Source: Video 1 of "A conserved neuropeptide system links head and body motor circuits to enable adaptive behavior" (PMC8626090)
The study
The authors examine how NLP-12, a C. elegans neuropeptide related to mammalian cholecystokinin, acts on movement and on the response to food availability. They use mutants and overexpression strains for the peptide and for two candidate receptors, CKR-1 and CKR-2, and track single worms on agar plates.

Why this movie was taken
It is the example recording of the nlp-12 overexpression strain, which stably expresses high levels of the wild-type nlp-12 genomic sequence. The yellow label reads nlp-12(OE). One worm is filmed with a camera on an agar plate with food; by the general methods these are 1-day adults on a thin lawn of OP50 bacteria. The image is greyscale transmitted light, with no fluorescent marker, and there is a single panel. The background shifts between the first and last frames, so the field of view is not fixed. The caption says 20-s video, sped up 4×; 152 frames fit about 20 s of real time, roughly 0.13 s per frame (inferred). No clock or scale bar is shown.

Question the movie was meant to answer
How does a worm overexpressing nlp-12 move on food, in its posture, body bending and path?

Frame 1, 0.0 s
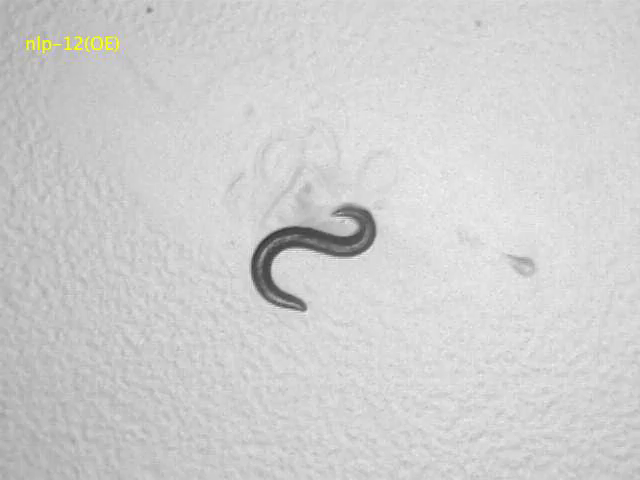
An adult *C. elegans* crawls on its side by contracting body-wall muscle on its dorsal and ventral faces in alternation. Cholinergic motor neurons excite muscle on one side while GABAergic neurons relax the opposite side, and head motor neurons set the bends that steer the animal. From earlier work, NLP-12 is made mainly in DVA, a stretch-sensitive interneuron with its cell body in the tail and a process running along the nerve cord. Its release is coupled to body movement and boosts acetylcholine release from motor neurons, partly through CKR-2. This strain makes excess peptide, so the movie asks how a strengthened signal changes posture, bending and path on food.

The worm is already deeply bent: its trunk forms a broad C, which reverses into a tight hook at the thin, pointed end, probably the tail. The blunter, paler end is probably the head. Such steep curvature, compared with the shallow sinusoid typical of wild type on food, fits strong muscle drive, but one posture could also be a passing turn. Curved, looping tracks in the bacteria beside the body suggest convoluted local travel, if this worm made them. Direction and speed cannot yet be judged.

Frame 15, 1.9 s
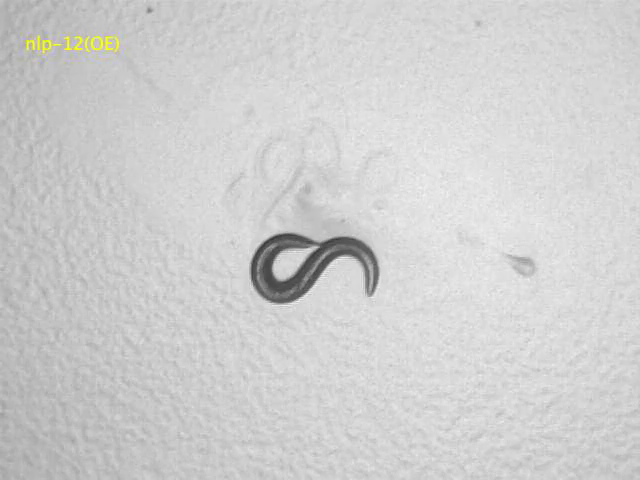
The worm is crawling forward through a very deep, omega-like turn, then bending its head just as strongly the other way. The blunt end leads: it curls inward until it meets the worm's own trunk at about 0.9 s, slides along the rear body, and hooks to the opposite side by 1.9 s. The tail unhooks and follows, which supports the earlier head and tail assignment. The trunk's C stays nearly fixed on the agar as the body feeds through it, so a bend begun at the head is passing backward in a coordinated way.

Muscle on both faces can therefore drive extreme flexion, arguing against a one-sided, locked contraction. Excess NLP-12 probably strengthens excitation of head and body motor neurons; SMD head neurons, known to support steep head bends, are a plausible target. Contact with the trunk may also have deflected the head. No reversal preceded the turn in this interval, and the animal gained little ground.

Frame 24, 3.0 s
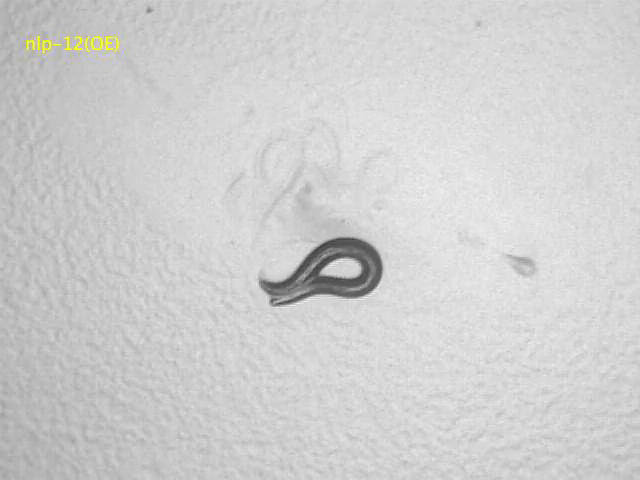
The worm makes a second omega-like turn straight after the first, toward its opposite side, while still crawling forward. The head keeps curling through open agar until about 2.4 s, touches the trunk near 2.6 s, then straightens and slides along the rear body to lie beside the tail by 3.0 s. This bend deepened before any contact, so the animal's own muscle drive produced it; touch may have mattered only for the later straightening.

Wild-type omega turns are usually ventrally biased. Here successive deep turns fall on both faces, so one must be dorsal, although the vulva cannot be seen to say which. Excess NLP-12 is therefore probably raising the gain of the alternating head-bending circuit on both sides rather than triggering a single escape-type turn. Deep bending could also stretch DVA and promote more release, but that is a guess.

The tail still follows around the earlier bend, so wave propagation is intact. The head has doubled back alongside its own body, so crawling yields little net travel.

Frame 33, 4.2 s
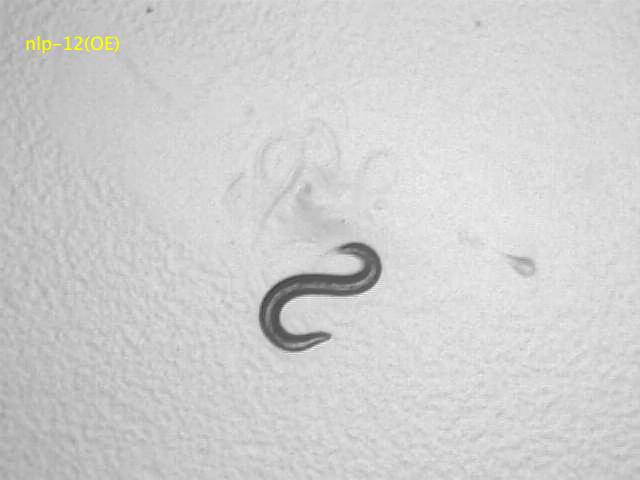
The worm crawls out of its second loop and at once drives a third deep bend, toward the face opposite the one that made the loop. The head slides past the tail by 3.4 s, then swings steadily through open agar until, at 4.2 s, it has reversed direction. Because nothing touches the head during most of this curl, contact with the body cannot explain its depth. That strengthens the case for high intrinsic drive to head muscle, probably through NLP-12 acting on head motor neurons, though the movie cannot show which cells or receptor respond.

The body is now a deep S, with the front and rear flexed toward opposite faces at the same time. Opposing muscles must still be relaxing in turn, so the excess peptide seems to exaggerate bending without abolishing dorsal–ventral alternation. The rear loop stays nearly fixed on the agar as the tail is drawn around it, so the animal is still moving forward without a reversal. Most of that crawling again goes into turning.

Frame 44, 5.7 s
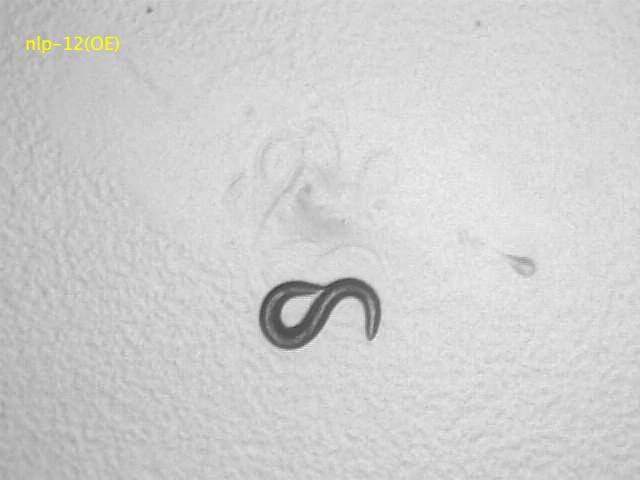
The worm closes its third deep bend into a full loop, then drives a fourth bend toward the opposite face, still crawling forward. The head curls through open agar, meets its own trunk at about 4.8 s, slides along the rear body to pass the tail by about 5.2 s, and has hooked away by 5.7 s. The head has now met the trunk at about 0.9, 2.6 and 4.8 s, in bends of alternating direction, so this is a repeating exaggerated head rhythm, not one isolated reorientation.

Each time, the head swings away after touching the body, so touch may help time the switch or simply deflect it. The new hook deepens beyond the tail, however, so active muscle must sustain it, probably through NLP-12-enhanced motor neuron excitation.

The tail leaves a fresh curved groove as it follows the previous bend. This shows little sideways slip and supports the idea that the worm made the older looping tracks nearby.

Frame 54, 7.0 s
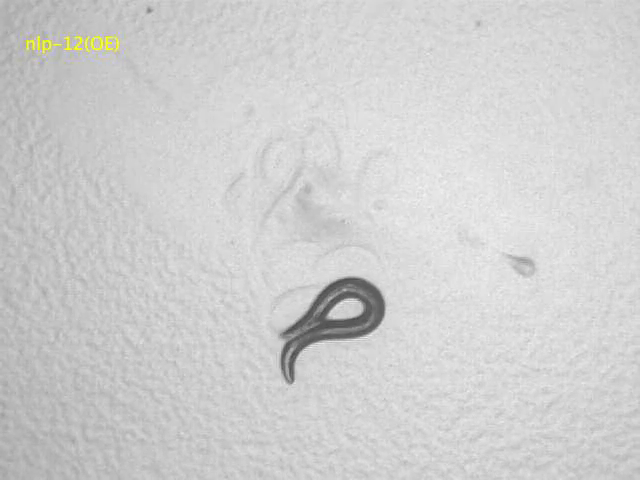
The worm completes its fourth deep bend as another closed loop, then begins a fifth toward the opposite face, still crawling forward. The head curls through open agar until about 6.1 s, reaches its own trunk near 6.4 s, slides along the rear body, and flexes the other way beyond it by 7.0 s. Successive trunk contacts are now about 1.6 to 2.2 s apart, so the head circuit is cycling fairly regularly, with each half-cycle large enough to make a near-complete turn. Excess NLP-12 is probably increasing the size of each bend while sparing the alternation. Whether it also alters the rhythm needs a wild-type comparison.

The head travels about half a body length along its curved path, yet the body's centre shifts by only about a tenth of a body length. Propulsion therefore works, and tight steering is what keeps the worm local. The tail slides out of the previous loop and leaves its outline in the bacteria, further evidence of low slip and intact backward propagation of the bend.

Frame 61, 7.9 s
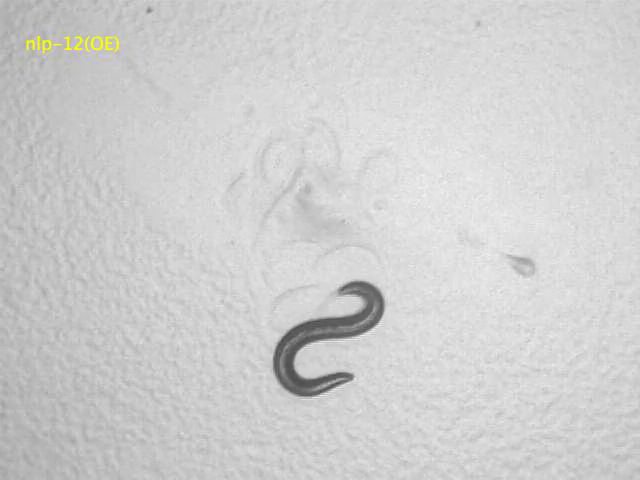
The worm deepens its fifth bend through open agar while still crawling forward, turning its head from beside the rear loop until it points back along the trunk's direction by 7.9 s. The head touches nothing during this swing, so here again head and neck muscle produce the curl without an obstacle to guide it. Strong motor drive, probably raised by excess NLP-12, remains the better explanation than deflection by the body.

The tail meanwhile slides out of the previous loop, separating from the trunk by about 7.7 s, and the body opens into a deep S. Front and rear are flexed toward opposite faces, and the bends stay nearly fixed on the agar as more posterior body feeds into them. In wild type, B-type motor neurons sense bending ahead of them and relay it backward. That coupling probably still works here, so a bend exaggerated at the head is inherited by the trunk. This interval cannot separate that from a direct effect of NLP-12 on body motor neurons.

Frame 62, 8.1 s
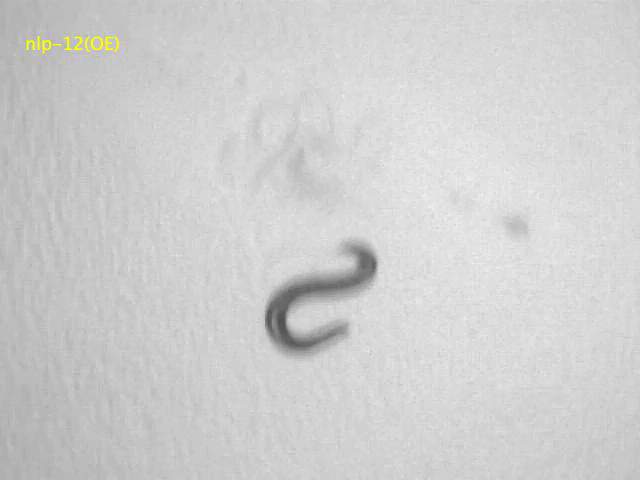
The worm keeps its deep S, with front and rear still flexed toward opposite faces, so the fifth bend neither relaxes nor reverses in this brief interval. The body, older tracks and nearby debris all jump together by a similar amount: the field of view moved, and the worm did not leap or crawl that distance. Similar abrupt jumps occur in the study's wild-type recording, so this is probably the tracker recentring the animal. The head appears curled slightly further and the tail slightly drawn in, as continued crawling would produce, although motion blur makes the amount uncertain.

About 0.13 s is short compared with the 1.6 to 2.2 s between earlier trunk contacts, so a nearly unchanged posture is expected even while the motor circuit is still cycling. It does not show a pause or a locked contraction. If the plate itself was moved, vibration could excite touch receptor neurons, which in wild type can trigger a reversal. No such response is visible yet, but it is worth bearing in mind when reading the next bends as effects of NLP-12.

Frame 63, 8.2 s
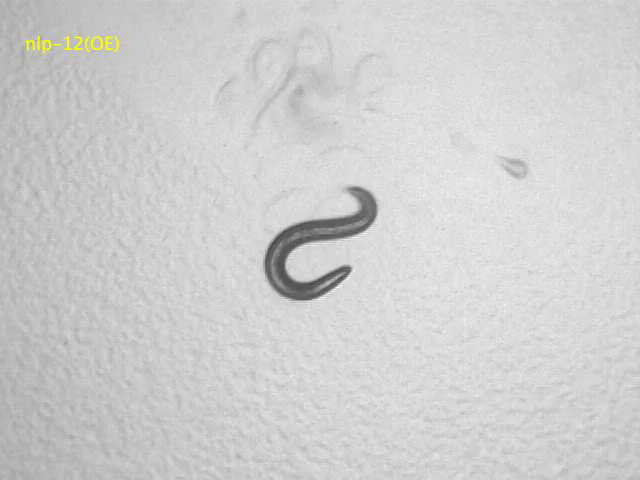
The worm keeps its deep S, with front and rear still flexed toward opposite faces, and goes on crawling forward. The body, older tracks and debris shift together again, so most of the apparent jump is movement of the field. Allowing for that, the tip of the head has swung further toward its own trunk than in the last sharp view at 7.9 s, and the tail has withdrawn around its bend by about 8% of a body length. The extra head curl suspected at 8.1 s was therefore real, and the motor rhythm has not paused.

The worm shows no reversal or body-wide shortening, so there is no sign yet of an escape response to the disturbance, although it is too early to exclude one. Curved grooves, some of them loop-shaped, lie within about a body length of the animal. If this worm made them, as its fresh tail grooves suggest, its deep turning began before the movie and has kept it local. That fits a sustained effect of excess NLP-12, but the tracks cannot show which receptor or neurons carry it.

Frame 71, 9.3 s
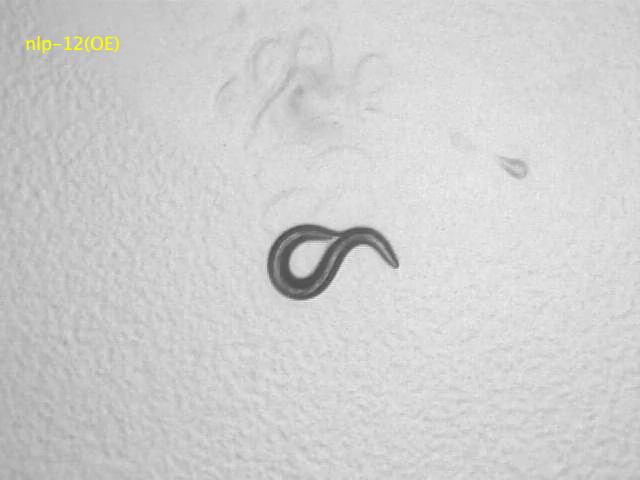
The worm closes its fifth deep bend into a loop and begins a sixth toward the opposite face, crawling forward throughout. The head swings through open agar in about 0.4 s, meets the rear body near 8.6 s, slides along it past the tail by 8.9 s, and flexes the other way by 9.3 s. Contact comes about 2.2 s after the previous one at 6.4 s, so the head rhythm continued across the field shift. The worm neither reverses nor pauses for long, which makes a vibration-triggered escape an unlikely cause of this turn.

The tail unhooks and is drawn in along the trunk while the loop behind the head stays almost fixed on the agar, so the wave still travels backward. Each head switch again follows contact with the body, so touch may help end a bend, whereas strong head-muscle drive, probably enhanced by excess NLP-12, starts and deepens it. The new bend is still shallow, too early to compare with the previous five.

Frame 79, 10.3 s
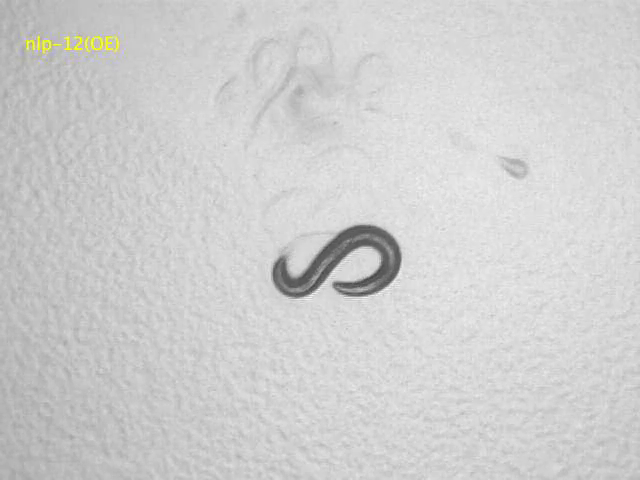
The worm drives its sixth bend as deeply as the earlier ones, so the shallow bend at 9.3 s was only its start. The head turns through well over 90° in open agar, ending pointed back at its own trunk with a small gap still between them. With no contact since the head left the rear body, its own muscle must be producing and holding this curl. In other work, GABAergic RME neurons limit the size of head bends. Excess NLP-12 probably tips the balance toward excitation, perhaps through SMD neurons, but weakened restraint would look the same here.

The tail withdraws around the previous loop by about a quarter of a body length, leaving the loop's upper edge as a thin groove. Forward propulsion therefore continues with little slip, while the front and rear flex toward opposite faces. About 1.7 s has passed since the last trunk contact, so the head rhythm remains within its earlier range.

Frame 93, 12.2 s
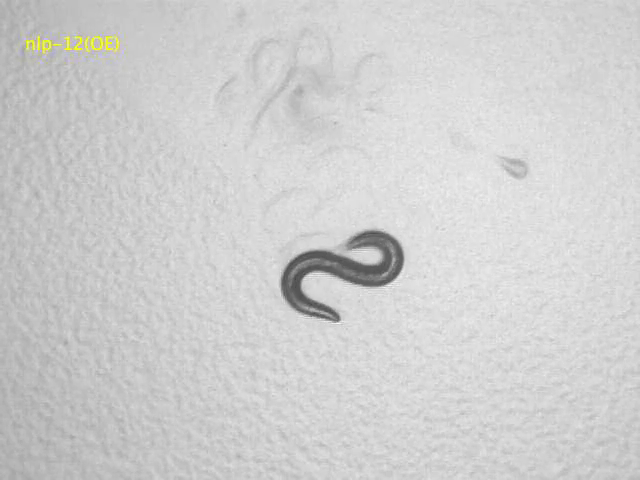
The worm closes its sixth deep bend into a loop, pushes its head across its own rear body, and makes a seventh bend toward the opposite face, crawling forward without a reversal. The head meets the rear body at about 10.5 s, just under 2 s after the previous contact. Its tip stays hidden against or across that segment for about 0.6 s, emerges on the far side, within the tail's hook, at about 11.1 s, clears the tail by 11.5 s, and turns through more than 90° in open agar by 12.2 s. The body is therefore an obstacle the head can cross, not an absolute barrier. Contact may have delayed or redirected the head, but nothing external guides the new curl, so head muscle must be driving it.

The trunk loop narrows but stays nearly in place as the tail is drawn around it and separates from the trunk, so bends are still relayed backward.

In earlier work, wild-type worms raised their turning just after losing food, a local search that requires NLP-12 from DVA, and overexpressing worms kept turning even on food (PMC4148232). This animal's persistent turning fits such a search-like motor pattern running regardless of food, though the movie cannot show what the worm senses.

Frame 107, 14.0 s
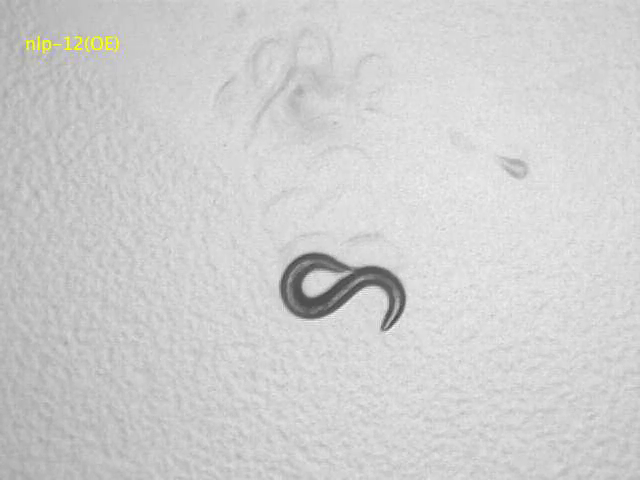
The worm closes its seventh bend into a loop and launches an eighth toward the opposite face, still crawling forward. The head swings quickly across open agar and meets the trunk by 12.8 s, about 2.2 s after the last contact. It lingers there for roughly 0.3 s, slides out past the tail by about 13.4 s, and has turned through more than 90° in open agar by 14.0 s.

The tail keeps advancing during that brief stall, so body propulsion continues while the head changes direction. In other work, the nose-touch neurons OLQ and IL1 trigger withdrawal of the head from side contact. They may help end each curl here, though simple mechanical blocking would look similar.

The withdrawn tail leaves the outline of its last loop as a new arc. Similar arcs extend from the animal toward the older tracks, so its large, alternating turns probably largely cancel, giving a slow net drift. Excess NLP-12 therefore seems to spend crawling on bending while sparing alternation.

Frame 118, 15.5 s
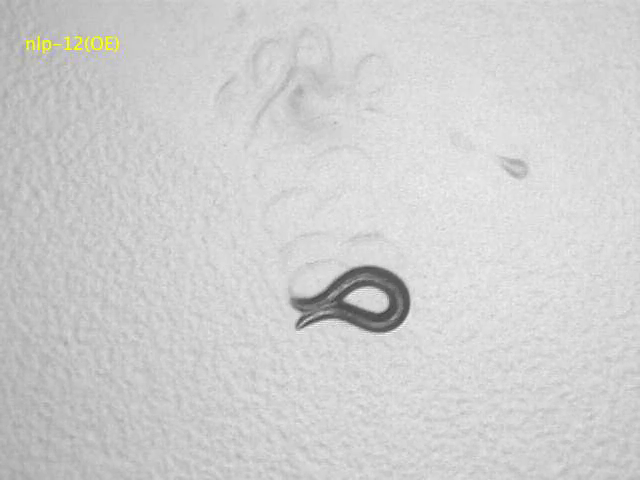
The worm closes its eighth bend into a loop and begins a ninth toward the opposite face, still crawling forward without a reversal. The head sweeps steadily through open agar and meets the trunk at about 15.0 s, 2.2 s after the previous contact. This time it does not linger: it glances along the rear body and is past the tail by 15.5 s, its tip just starting to flex the other way. The earlier 0.3 s stall is therefore not a fixed part of the switch. Contact angle may set how long the head is held up, and touch-evoked withdrawal remains possible.

The tail feeds out around the previous loop, leaving another arc just beyond the last. These arcs lie in two staggered rows, as alternating, similar-sized turns would produce, supporting slow net drift by a small fraction of a body length per cycle. Excess NLP-12 probably sustains high bending gain on both faces, through either receptor, while the propagating wave stays intact.

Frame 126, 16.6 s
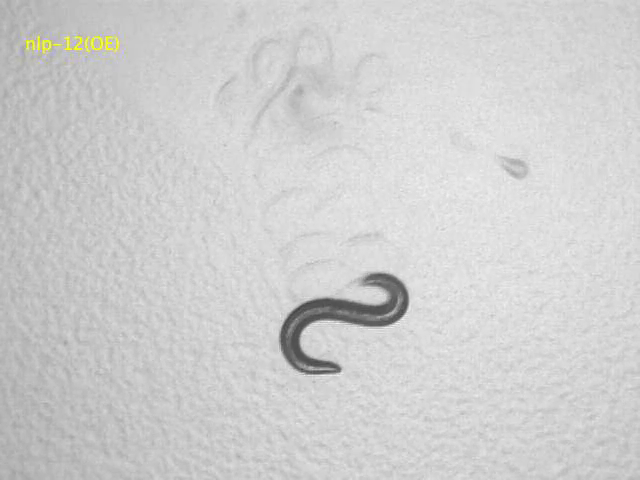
The worm drives its ninth bend to full depth in open agar, still crawling forward. After leaving the tail, the head and neck run almost straight until about 15.9 s, then curl steadily, so that by 16.6 s the head has turned through more than 90° and points back beneath the trunk. The straight phase shows head muscle passing through a neutral posture between opposite bends, so the previous side relaxes before the new side takes over.

In other work, drugs that cause persistent cholinergic excitation leave worms shortened and paralysed. This animal shows neither effect, so excess NLP-12 probably amplifies excitation in phase with the motor rhythm rather than contracting all muscle tonically. Stretch-coupled release from DVA would suit that, but the movie cannot show when peptide is released.

The tail withdraws by about a quarter of a body length and frees itself from the trunk by 16.4 s, opening the loop into a deep S. Propulsion and backward relay of the bend therefore remain intact.

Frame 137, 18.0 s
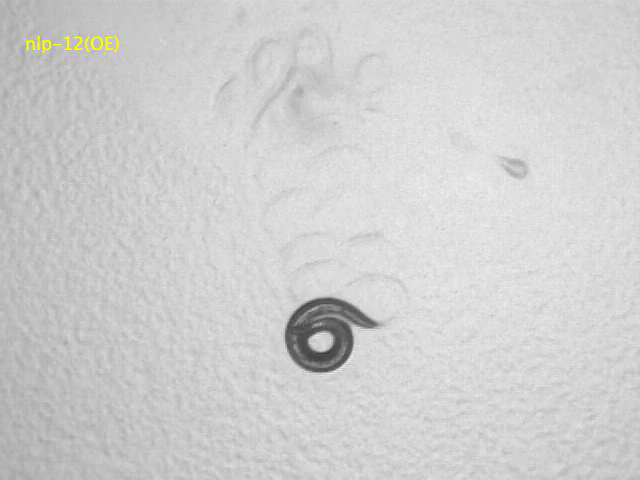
The worm's ninth bend does not switch sides when the head reaches the body: it keeps tightening into a closed coil while the animal crawls forward. The head curls through open agar, meets the trunk almost end-on at about 17.5 s, roughly 2.5 s after the last contact, and turns inward along the loop's inner face. By 18.0 s it has turned about a full circle and presses against, or crosses, the far side of the loop.

Most earlier heads slid toward the tail, and one crossed the rear body, before flexing the opposite way, so I had suggested that touch helps end each curl. This bend weakens that idea: contact alone is not sufficient. Contact angle probably sets which way the head is deflected, while sustained one-sided drive, perhaps through NLP-12 acting on SMD neurons, keeps muscle flexed. In earlier work, overexpressing worms coiled occasionally (PMC4148232), but wild-type worms also make rare, deep 'delta' coils (PMC5030097), so one coil does not by itself point to excess peptide.

The tail unbends and advances, leaving another arc, so propulsion and backward relay of bends continue. Whether alternation resumes after this coil is not yet visible.

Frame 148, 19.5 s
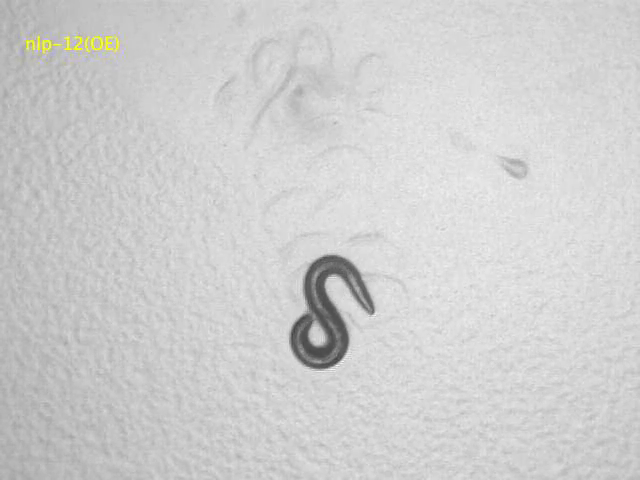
The worm breaks out of its coil and resumes alternation, driving a tenth deep bend toward the opposite face. Its head crosses its own trunk and emerges by 18.3 s, settling the earlier question of whether it merely pressed against the loop. The neck then flexes the other way and the head hooks back by 19.2 s. The ninth bend was thus prolonged, not locked: the opposing muscle could still take over. As in the sixth bend, the head passed across the body instead of being turned aside by it. The switch again follows contact, so touch could contribute, but its timing is not fixed.

By 19.5 s the head and neck extend straighter beyond the new bend, while the tail withdraws around the old loop, its tip still close against the trunk. Front and rear are flexed toward opposite faces, so the bend is still passing backward during forward crawling.

Across the movie, excess NLP-12 is associated with about ten deep bends of alternating direction, with no evident reversal and little net travel. Excess peptide probably raises head and body bending gain, but the receptors and neurons involved need the mutant comparisons.

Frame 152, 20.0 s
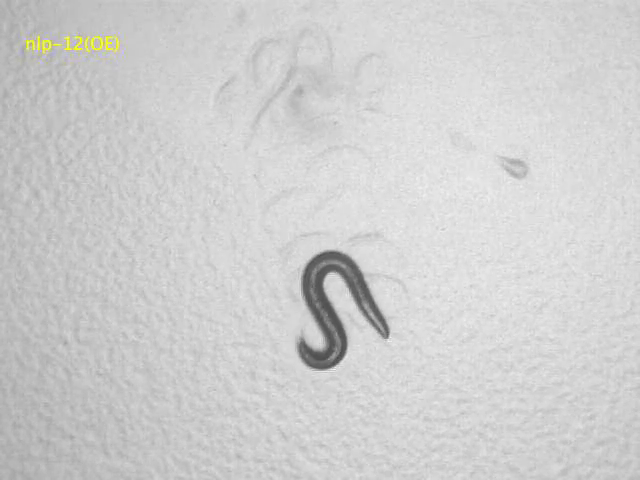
The worm stops tightening its tenth bend and crawls forward with its head and neck almost straight, advancing about a tenth of a body length in half a second. The head tip flexes slightly toward the opposite face at 19.9 s, but this has largely eased by 20.0 s, so an eleventh deep bend cannot yet be claimed.

The curl opened with a clear gap between head and trunk. Body contact is therefore not needed to end a curl, which weakens my earlier idea that touch times the switch. Head muscle probably relaxes through the motor circuit's own rhythm, with proprioceptive feedback a possible contributor.

The tail separates from the trunk and withdraws around the old loop by a similar distance, while the bend behind the neck stays nearly fixed on the agar. Backward relay and propulsion thus remain intact to the end. Excess NLP-12 probably raises bending gain without locking muscle, although the responsible receptor cannot be read from this strain alone.

